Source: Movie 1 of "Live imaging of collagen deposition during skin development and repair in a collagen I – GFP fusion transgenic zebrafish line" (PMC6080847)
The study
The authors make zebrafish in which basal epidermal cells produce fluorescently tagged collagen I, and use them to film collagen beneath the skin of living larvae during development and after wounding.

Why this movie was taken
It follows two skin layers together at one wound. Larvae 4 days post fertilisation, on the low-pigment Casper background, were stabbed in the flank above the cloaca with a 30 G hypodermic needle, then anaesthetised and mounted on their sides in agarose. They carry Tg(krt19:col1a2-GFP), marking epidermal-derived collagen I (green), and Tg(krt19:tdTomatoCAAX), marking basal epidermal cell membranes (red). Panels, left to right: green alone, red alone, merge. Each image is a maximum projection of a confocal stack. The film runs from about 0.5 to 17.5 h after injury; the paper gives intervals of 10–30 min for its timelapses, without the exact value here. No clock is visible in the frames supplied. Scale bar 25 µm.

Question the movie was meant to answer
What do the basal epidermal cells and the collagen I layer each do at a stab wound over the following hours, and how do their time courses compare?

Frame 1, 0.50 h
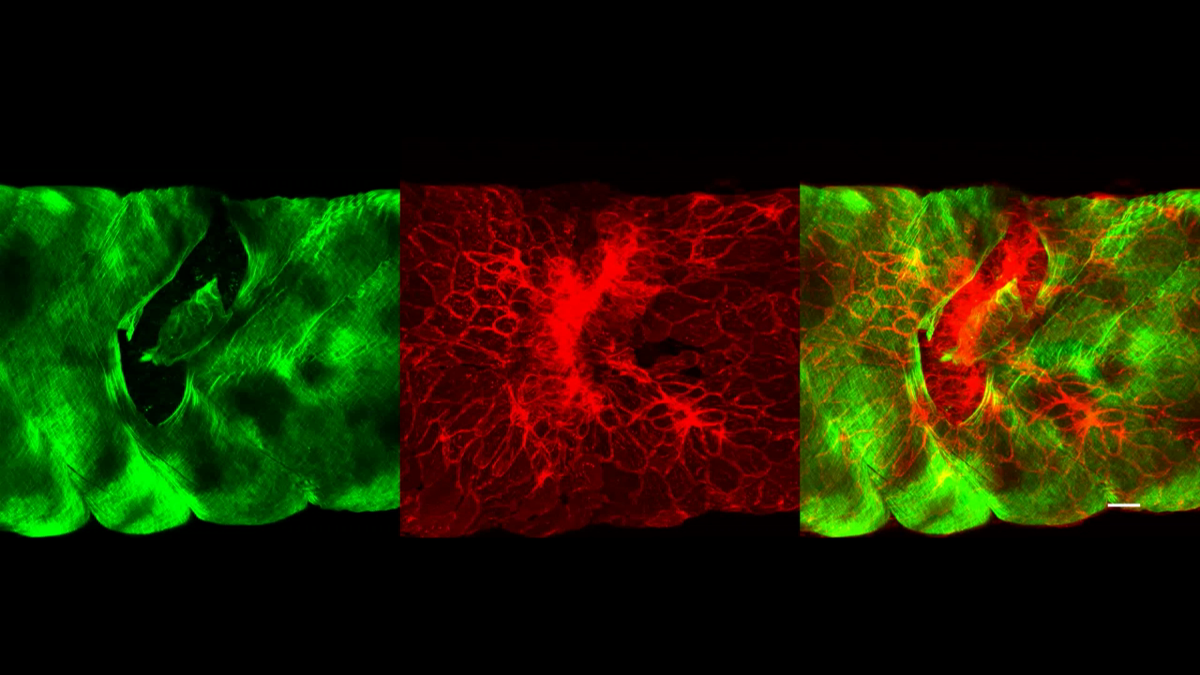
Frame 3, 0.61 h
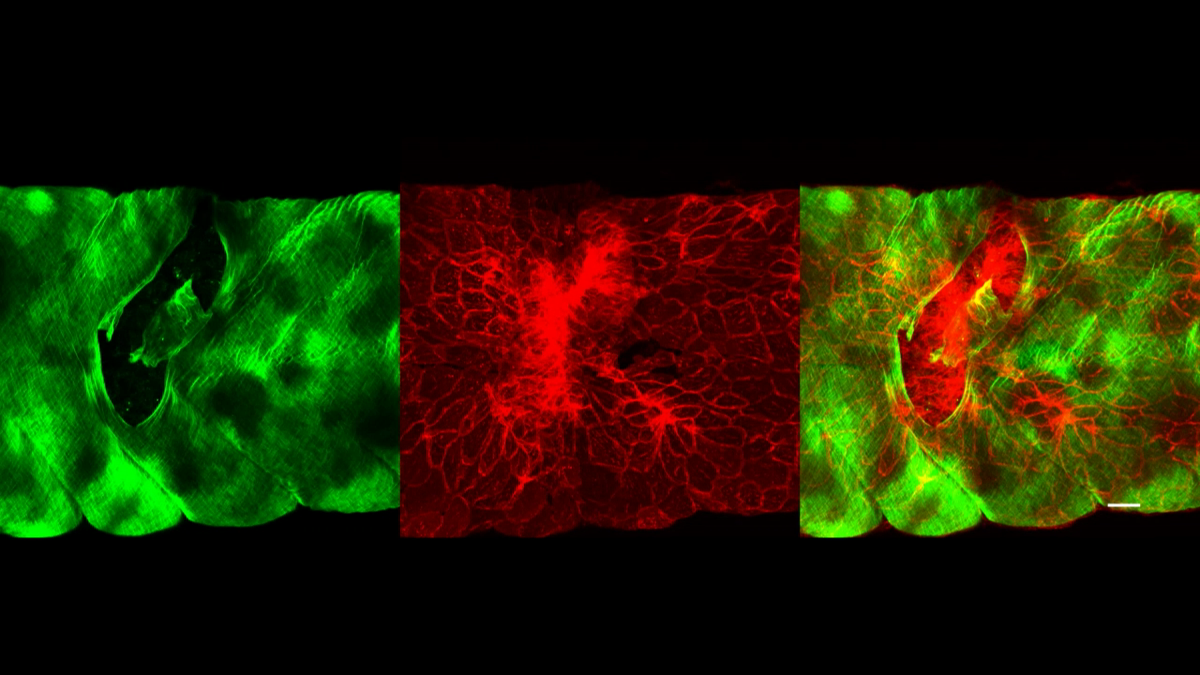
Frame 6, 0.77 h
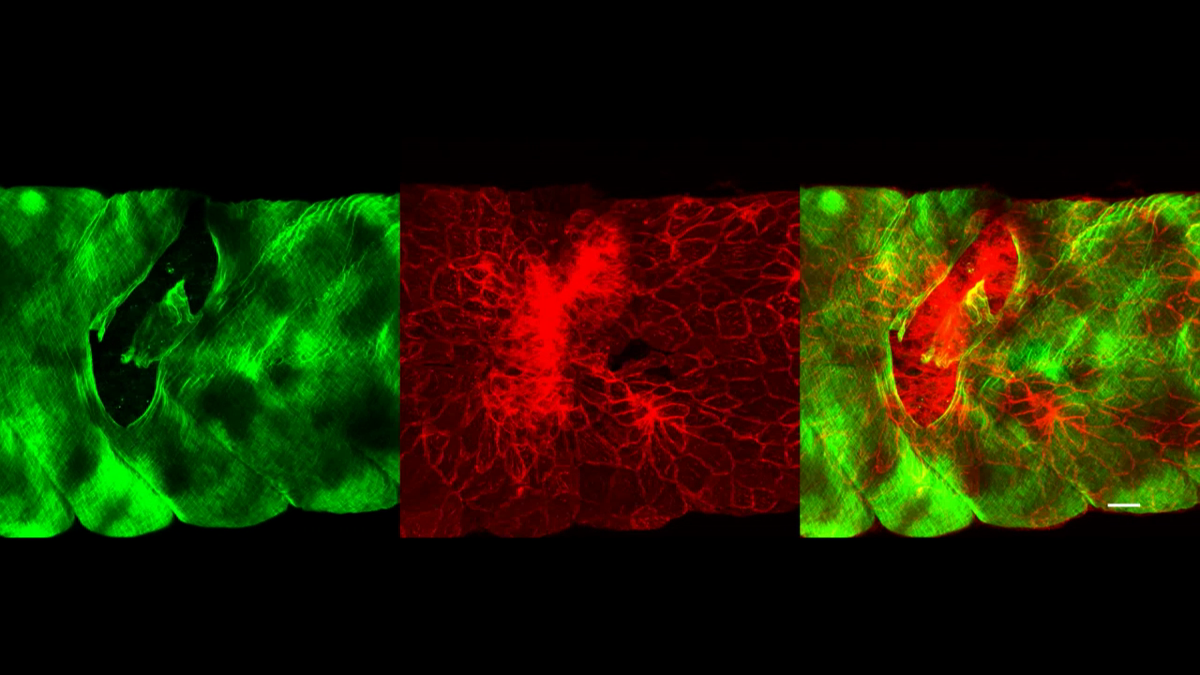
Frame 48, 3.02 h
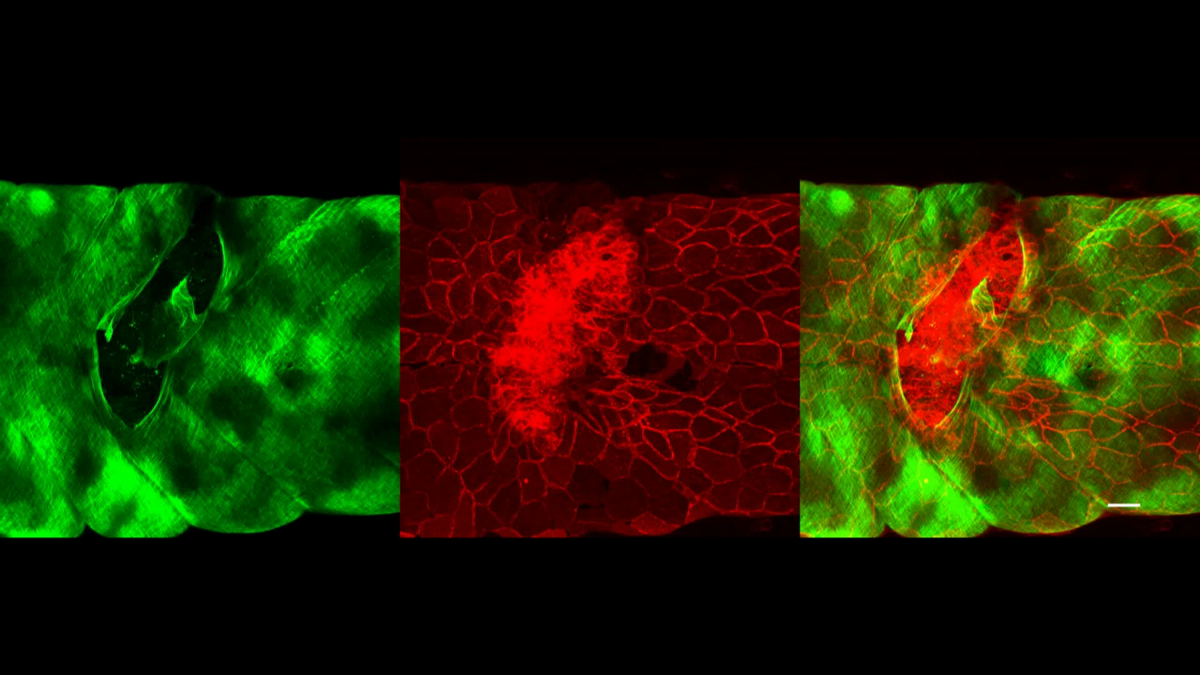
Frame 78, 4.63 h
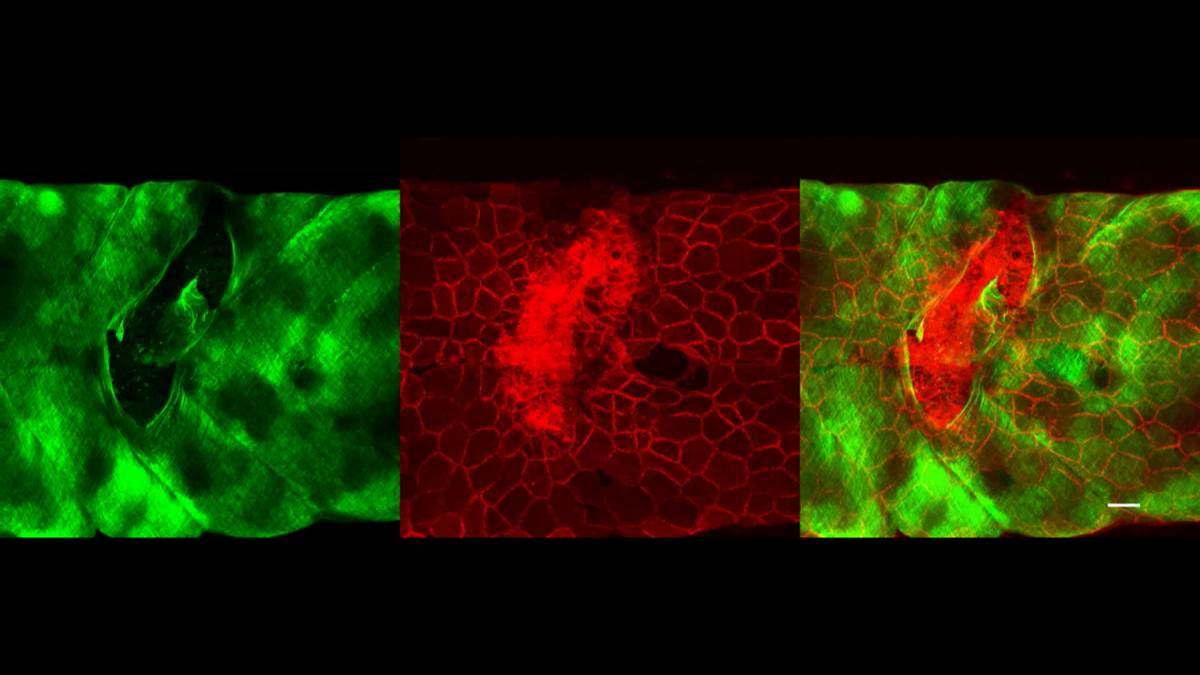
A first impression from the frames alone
Intact collagen carries transient oblique streaks that fade as epidermal pull ends. Seen: at 0.50-0.98 h the untorn collagen behind the wound shows strong, roughly parallel oblique bright streaks. They are weaker by about 1.5 h and mostly gone by 2.4-3 h, although the fine weave is sharp again at 2.9-3.0 h. The tear margins barely move meanwhile. Established: a thin sheet under in-plane load can wrinkle, and wrinkles look bright in a projection. Inference: the collagen was not wholly passive. It was probably wrinkled by basal-cell traction or by the stab, and flattened as the inward movement stopped near 1.5 h. This qualifies the notes' picture of a sheet that only the cut disturbed. Compression softness at 1.5-2.4 h and bleaching could contribute.

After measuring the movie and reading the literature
Skin collagen behind a wound creases, then flattens
In one wounded zebrafish larva, the untorn collagen sheet behind a stab wound carries fine parallel streaks that largely fade by about 3 hours, while that sheet lengthens by a few per cent across them, as a creased cloth might when it flattens.

Beneath larval zebrafish skin lies a collagen sheet woven in two crossing directions. The first reader saw bright oblique streaks in the untorn sheet behind a stab wound, fading within about two hours, and proposed creases made by the migrating epidermis or by the stab. Depth data and perturbations, which would prove creasing and its cause, are not available, and only one larva could be measured.

The fading is real. Video compression removes detail everywhere at about 1.3 h until nearly 3 h, so the exact timing is blurred. Comparing the streak direction with the crossing weave in clean frames, the ratio falls from 1.56 at 0.55 h and 1.44 at 1.25 h to 1.07 at 2.97 h. All 12 streaked posterior patches lost streak texture, and none of 3 anterior ones did. Of 20 strong ridges, 14 faded, against 2 of 20 in the crossing direction; 6 persisted, and dorsal ridges weakened without vanishing. Brightness is constant and blurring cannot imitate the change.

The sheet also changes shape. From 1.20 to 3.13 h the posterior collagen lengthens by 3.4% across the streaks and 1.1% along them; anterior collagen does not. Stretch across exceeds stretch along in 20 of 24 posterior patches and 1 of 12 anterior. A creased sheet drawn flat would do this. However, within the posterior sheet, patches that stretched more did not lose more streak (p = 0.30), and three dorsal patches stretched mainly along the streaks. Creasing is therefore an inference, at about 60%.

The cause is open. Timing suits epidermal pull: anterior basal cells slow at about 1.2 h, as the stretch begins, and posterior cells then shift back. Place does not: collagen beneath the sustained anterior migration barely changes, and behind the wound the cells had slowed by 0.7 h. The stretch covers the posterior trunk, including ventral skin with few streaks. Relaxing muscle or posture, or recovery from the stab, fits as well.

The paper describes wrinkled margins and released tension. Its Fig. 3B shows streaks at about 20 min and fewer at 2 h, without comment; this is suggestive, uncounted, and possibly the same fish. Unwounded skin in Fig. 2B shows an even weave. Movie 2 and Figs S3 and S6 are too late to test it. I found no closer report.

What is left as new is modest: in one larva, streaks away from the wound margin reverse within hours while the sheet re-extends. The decisive test is xz reslices from several larvae, with epidermal motion and muscle contraction blocked separately.

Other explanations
1. Relaxation of trunk muscle or posture after the stab (a cause of the same creasing, about 35%). For: stretch spreads through the posterior trunk, including ventral skin with few streaks, and displacement grows with distance behind the tear; the fish drifted about 29 px in the first 20 min. Against: tricaine was used; anterior trunk does not lengthen. Not excluded, and no muscle signal is available.

2. Slow recovery from stab stretch, elastic recoil or swelling (cause, about 35%). For: the paper reads wrinkled margins as released tension. Against: the measured tear width hardly changes (one row) and margins are still wrinkled at 1 dpi in Fig. 3C. No volume measurement.

3. Body roll or tilt (about 20% as the main explanation of the stretch). It could foreshorten one side and change directional focus. Against: loss is selective for one direction, 14 of 20 ridges against 2 of 20 crossing. Not fully excluded without stacks.

4. Unchanged fibres with bleaching, blur or compression (about 10%). Bleaching and isotropic blur are rejected. The codec explains the drop at 1.3 h, not the clean-frame loss at 2.97 h.

5. Remodelling of fibres within 2 h (about 5%). Weave persists and brightness is constant.

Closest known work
Nearest: PMC6080847 (source, opened). Same wound and reporter, with wrinkled margins attributed to released tension. New here: streaks in the intact sheet fade within about 2.5 h, with a region-specific stretch, in one larva.

PMC7721437 (Kennard and Theriot, passages opened): lacerated larval zebrafish tissue contracts around the wound in 15-20 min. A possible driver; no collagen deformation in the passages returned.

PMC11361710 (Fister 2024, passages opened): rapid keratinocyte migration after burn; no transient creasing in the passages returned.

PMC5790375 (LeBert 2018, passages opened) and PMC6602581 (Miskolci 2019, passages opened): SHG collagen in fin wounds, projections from 18 h, fibre loss or realignment over days. Different tissue and time scale.

Searches on wrinkling at skin or basement-membrane wounds returned no match. McCluskey 1993 is known only through the source paper.

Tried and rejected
- Raw streak contrast: all regions fell together at 1.3 h through compression; replaced by the along/across ratio.
- Bleaching and isotropic blur: rejected.
- Patch-by-patch link of stretch to streak loss within the posterior sheet: not significant.
- First strain run failed on a software argument; redone.
- Early stretch (0.55 to 0.71 h, -4.6%) not relied on because of large drift.
- Automatic tear area failed. Tear width was unreliable in three of four rows.
- Long-interval red displacement too poorly matched anteriorly; only short-step speeds used.
- My earlier statement that the dorsal flank does not fade was too strong: 3 of 4 dorsal patches weaken but ridges persist.
- Movie 2 as a repeat: wrong stage.

